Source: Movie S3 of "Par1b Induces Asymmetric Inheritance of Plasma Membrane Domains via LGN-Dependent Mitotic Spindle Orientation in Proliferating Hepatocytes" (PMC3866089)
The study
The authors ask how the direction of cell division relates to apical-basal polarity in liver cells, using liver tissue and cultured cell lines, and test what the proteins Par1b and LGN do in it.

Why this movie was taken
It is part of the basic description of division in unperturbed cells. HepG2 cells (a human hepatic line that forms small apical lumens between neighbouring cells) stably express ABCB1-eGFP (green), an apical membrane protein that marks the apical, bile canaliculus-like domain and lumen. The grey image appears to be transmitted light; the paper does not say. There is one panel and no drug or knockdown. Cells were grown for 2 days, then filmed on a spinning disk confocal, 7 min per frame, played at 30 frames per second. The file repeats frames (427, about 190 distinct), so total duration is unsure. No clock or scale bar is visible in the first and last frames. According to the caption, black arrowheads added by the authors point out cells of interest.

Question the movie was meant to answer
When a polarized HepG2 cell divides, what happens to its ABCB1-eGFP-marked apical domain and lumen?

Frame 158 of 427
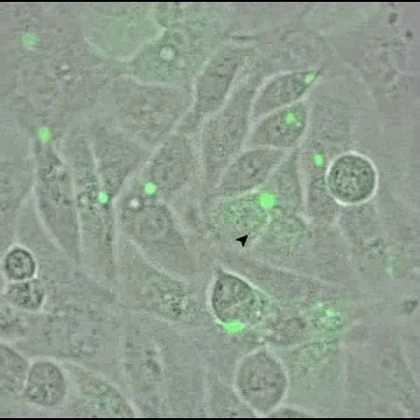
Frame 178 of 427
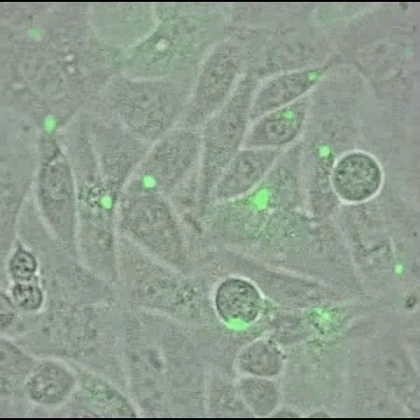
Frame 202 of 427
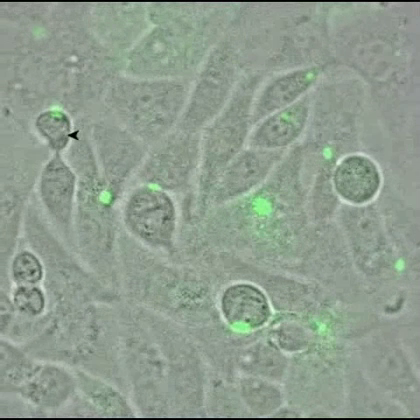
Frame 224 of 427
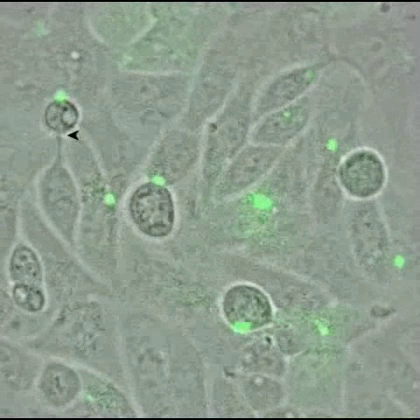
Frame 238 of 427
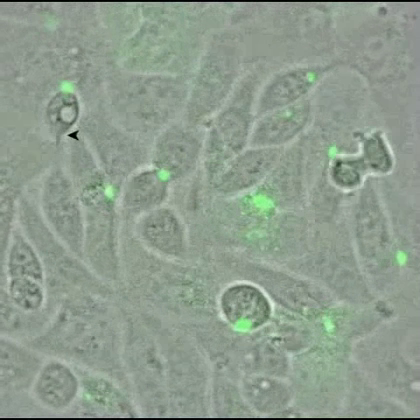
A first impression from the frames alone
The daughters whose furrow met the lumen lose their visible border, so cytokinesis may have regressed. Seen: a clear cleft separates two bodies at frame 147, is faint at 158-159 and cannot be followed from 171 onward. ABCB1 puncta, first concentrated in the left daughter, then spread over the whole area. Later one broad territory with one lumen and one trail of puncta fills the place, much as before division. Known: hepatocytes can become binucleate through incomplete cytokinesis. Inference: a furrow ending at a junction-sealed lumen may fail to complete, so division geometry could bear on binucleation. Simple flattening, which makes borders invisible in transmitted light, is equally possible.

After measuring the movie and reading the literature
Border between liver-cell daughters fades after division
After one liver cell divides with its furrow touching the bile lumen, the visible line between its two daughters fades over one to two hours, most likely because the cells flatten, though fusion back into one cell cannot be tested without a membrane or nuclear marker.

What cannot be tested comes first: this movie has no nuclear, membrane or midbody marker, so whether the division was completed is open. This concerns one division.

A HepG2 cell beneath a large ABCB1-rich lumen divides at frames 131-140, its furrow running up to the lumen. The first reader saw the line between the daughters disappear and asked whether the division had been undone.

The fading is real. Ridge contrast falls from 77 at frame 140 to 22 at 158 and 18 at 167, against a null whose 95th percentile is 12.8. It is marginal to about 186 and flickers around a local null until 212, later than the reader thought. Allowing for repeated frames, the main fade takes 1 to 1.75 hours. A neighbouring edge keeps its contrast. The claim about puncta is weak: the left share falls only from 0.60 to 0.53, within its range before division, and the right side does not gain.

Loss of visibility is not loss of membrane, because transmitted-light borders are bright between round cells and faint between flat ones. Of three control divisions in the same field, none with a furrow ending at a visible lumen, two lose their border by the same measurement (10 of 10 and 17 of 23 later readings below the local null), and one keeps it (13 of 14 above). The tested division has 7 of 23 below. The fade is therefore not special to the furrow that met the lumen, though completion in the controls is itself assumed.

Some evidence points the other way. After frame 170 the far half of the border fades before the lumen end, as a retracting membrane might. One control's readings rise again later, perhaps through a neighbour's halo. The timing lies within the 0.5-2.5 hours for late regression in human hepatocyte organoids. Nucleolus-like spots on both sides of the trail fit two cells or one binucleate cell equally, and a bright dot by the lumen proves nothing, as midbodies outlast regression.

In two of two WIF-B9 divisions whose furrow met a lumen, two nuclei are seen, with a cleft to the end in S9. The source paper counts such divisions but, in the text searched and Figures 4, S2, S3 and S7, does not follow their completion. Late regression is known.

I judge flattening about 75% likely, regression 20%, and regression caused by the lumen 5%. A membrane and nuclear marker would settle it.

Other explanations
1. Late furrow regression giving a binucleate cell (about 20%). For: fade of 1-1.75 h lies inside the 0.5-2.5 h regression window in human hepatocyte organoids; one lumen and one trail afterwards; far half of the border fades first after 170. Against: 2 of 3 control borders fade likewise; no gain of green on the right; no retraction before 164. Two nuclei would fit this rival and the main explanation equally.
2. Focus, compression or display alone (about 5%). For: heavy compression, repeated frames. Against: reference edge stays 21-40 while the border falls to noise.
3. Bright dot near the lumen end of the old border (about 270-280,210-216): separable from 161, recurring to 424, 14-22 px from lumen centre, weak or absent at 244-250. May be a midbody remnant, cell vertex or lipid droplet. Not decisive: midbodies outlast regression, and grains of value 20-37 lay in that box before division.

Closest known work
Nearest: PMC11090133 (opened). Human fetal hepatocyte organoids; 5-8% of M phases become binucleate by late regression 0.5-2.5 h after furrowing, shown with E-cadherin, tubulin and nuclear markers. Same: human hepatic cells, full ingression, border loss on that time scale. Differs: proven there; the passages I read do not relate it to a furrow meeting the lumen. Only that geometric link would be new, and it is untested here.
PMC5125678 (opened): mouse hepatocyte lines; TGFbeta1 causes furrow regression and binucleation in DIC time-lapse, captured only in treated cultures. Lumen not considered in the passages read.
PMC3866089 (source, opened): furrow position relative to lumen, not its completion.
PMC4976216 (not opened, abstract): midbody and apical lumen initiation; relevant only to the dot.

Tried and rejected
Temporal-variance maps to find nuclei: failed; motion and compression dominate. Parallel-shifted lines as null: too few; replaced by 180 random lines and then by a local null for each division. The horizontal line at y about 212 (x 275-310, frames 182-300) as the rotated daughter border: rejected, since a similar line bounds the upper neighbour before division. The bright dot as proof of abscission: rejected. Unaveraged red-channel views: no late border. The pair dividing near frame 92-98 was viewed but not measured, as its daughters meet only at narrow ends.

